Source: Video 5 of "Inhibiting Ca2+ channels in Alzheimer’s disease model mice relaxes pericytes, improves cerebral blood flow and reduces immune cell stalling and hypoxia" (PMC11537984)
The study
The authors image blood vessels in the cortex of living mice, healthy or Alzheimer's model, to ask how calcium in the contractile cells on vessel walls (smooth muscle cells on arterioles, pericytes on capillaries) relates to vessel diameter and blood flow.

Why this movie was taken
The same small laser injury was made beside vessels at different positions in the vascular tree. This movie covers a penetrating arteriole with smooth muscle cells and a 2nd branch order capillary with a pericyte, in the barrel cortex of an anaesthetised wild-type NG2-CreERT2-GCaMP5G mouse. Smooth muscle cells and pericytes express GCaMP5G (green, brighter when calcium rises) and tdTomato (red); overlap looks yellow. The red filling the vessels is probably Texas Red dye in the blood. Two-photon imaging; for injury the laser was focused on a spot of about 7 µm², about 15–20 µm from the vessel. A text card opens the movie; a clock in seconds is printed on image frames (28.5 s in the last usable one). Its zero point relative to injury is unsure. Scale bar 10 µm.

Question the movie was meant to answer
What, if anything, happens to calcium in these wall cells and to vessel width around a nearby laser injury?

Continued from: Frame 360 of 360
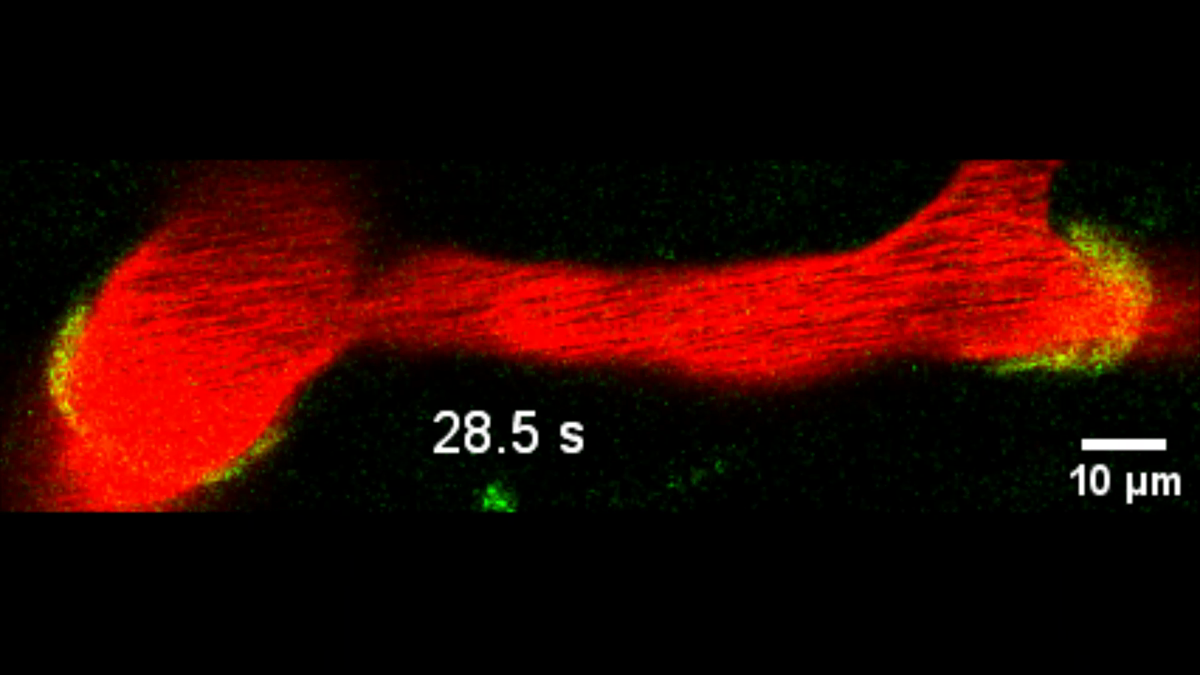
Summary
Penetrating arterioles feed cortical capillaries. Smooth muscle and pericytes set vessel width largely through calcium, which activates myosin and narrows the lumen. Here a probable penetrating arteriole with smooth muscle patches gives off a branch to a fork, where a probable pericyte cups the wall. From −30.0 to −0.5 s the vessels show vasomotion: the branch swings from about 8% below to 12% above its average, the arteriole by a few percent, and wall-cell GCaMP5G moves the opposite way, with smooth muscle leading by about 0.5–1 s. The injury-labelled image is a single dim still. From 0.0 s the branch widens, reaching about 30% above baseline at 5 s, with the arteriole about 9% and the fork about 11% wider, while GCaMP5G falls by about 15–25% in both cell types. Width and calcium return between about 14 and 17 s. Afterwards smooth muscle GCaMP5G runs about 16% above baseline and the arteriole is 3–4% narrower, until both ease back in the last second or so. Blood keeps flowing and no dye leaks.

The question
Nearby injury is followed by a fall in wall-cell calcium and a transient dilation lasting about 16 s, not by contraction. Comparing the baseline (frames 211–270) with 0.0–14.5 s (frames 303–332) and 17–28.5 s (frames 337–360) shows the rise and recovery. Labelled wall cells move outward by about 1 µm and come back, so brighter dye is not the cause. The authors' claim of no contraction holds, but it leaves out the dilation. In the authors' companion video of pericytes beyond the third branch order, the same type of injury makes GCaMP5G brighter, by about twofold in the first recording, and narrows the lumen, so the response appears to differ along the vascular tree. A faint new glow from 0.0 s, at least 12 µm from the branch wall, is probably the edge of the burn; the pericyte is about 30 µm from it. Limits: this is one recording without a sham burn, a transient in the unclocked gap would be missed, and part of the dimming may come from stretching, focus or bleaching.

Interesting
First, these cells relax where pericytes farther down contract. Potassium acting through Kir channels is a guess for the cause; in other work it dilates upstream arterioles from the capillary bed (PMC6117155). I am confident of the dilation, fairly confident of the calcium fall and unsure of the cause. Normalising GCaMP5G to tdTomato, blocking Kir channels with barium and sham burns would test it.

Second, the branch shows the largest percentage width changes although no bright GCaMP5G-positive cell lies along its midsection in this plane. Wall cells above or below the plane, weak reporter expression or pressure changes passed on from the arteriole could be responsible. I am fairly sure of the missing signal, but unsure of the cause. Volume imaging with smooth muscle actin staining would show the missing cells.

Third, the branch narrows where it leaves the arteriole, before and after injury. It could be a precapillary sphincter, a contractile cell around an indentation at this junction in mouse cortex (PMC6971292), or a vessel leaving the focal plane. Confidence is low. Z-stacks, actin staining and vasoactive drugs would distinguish these.

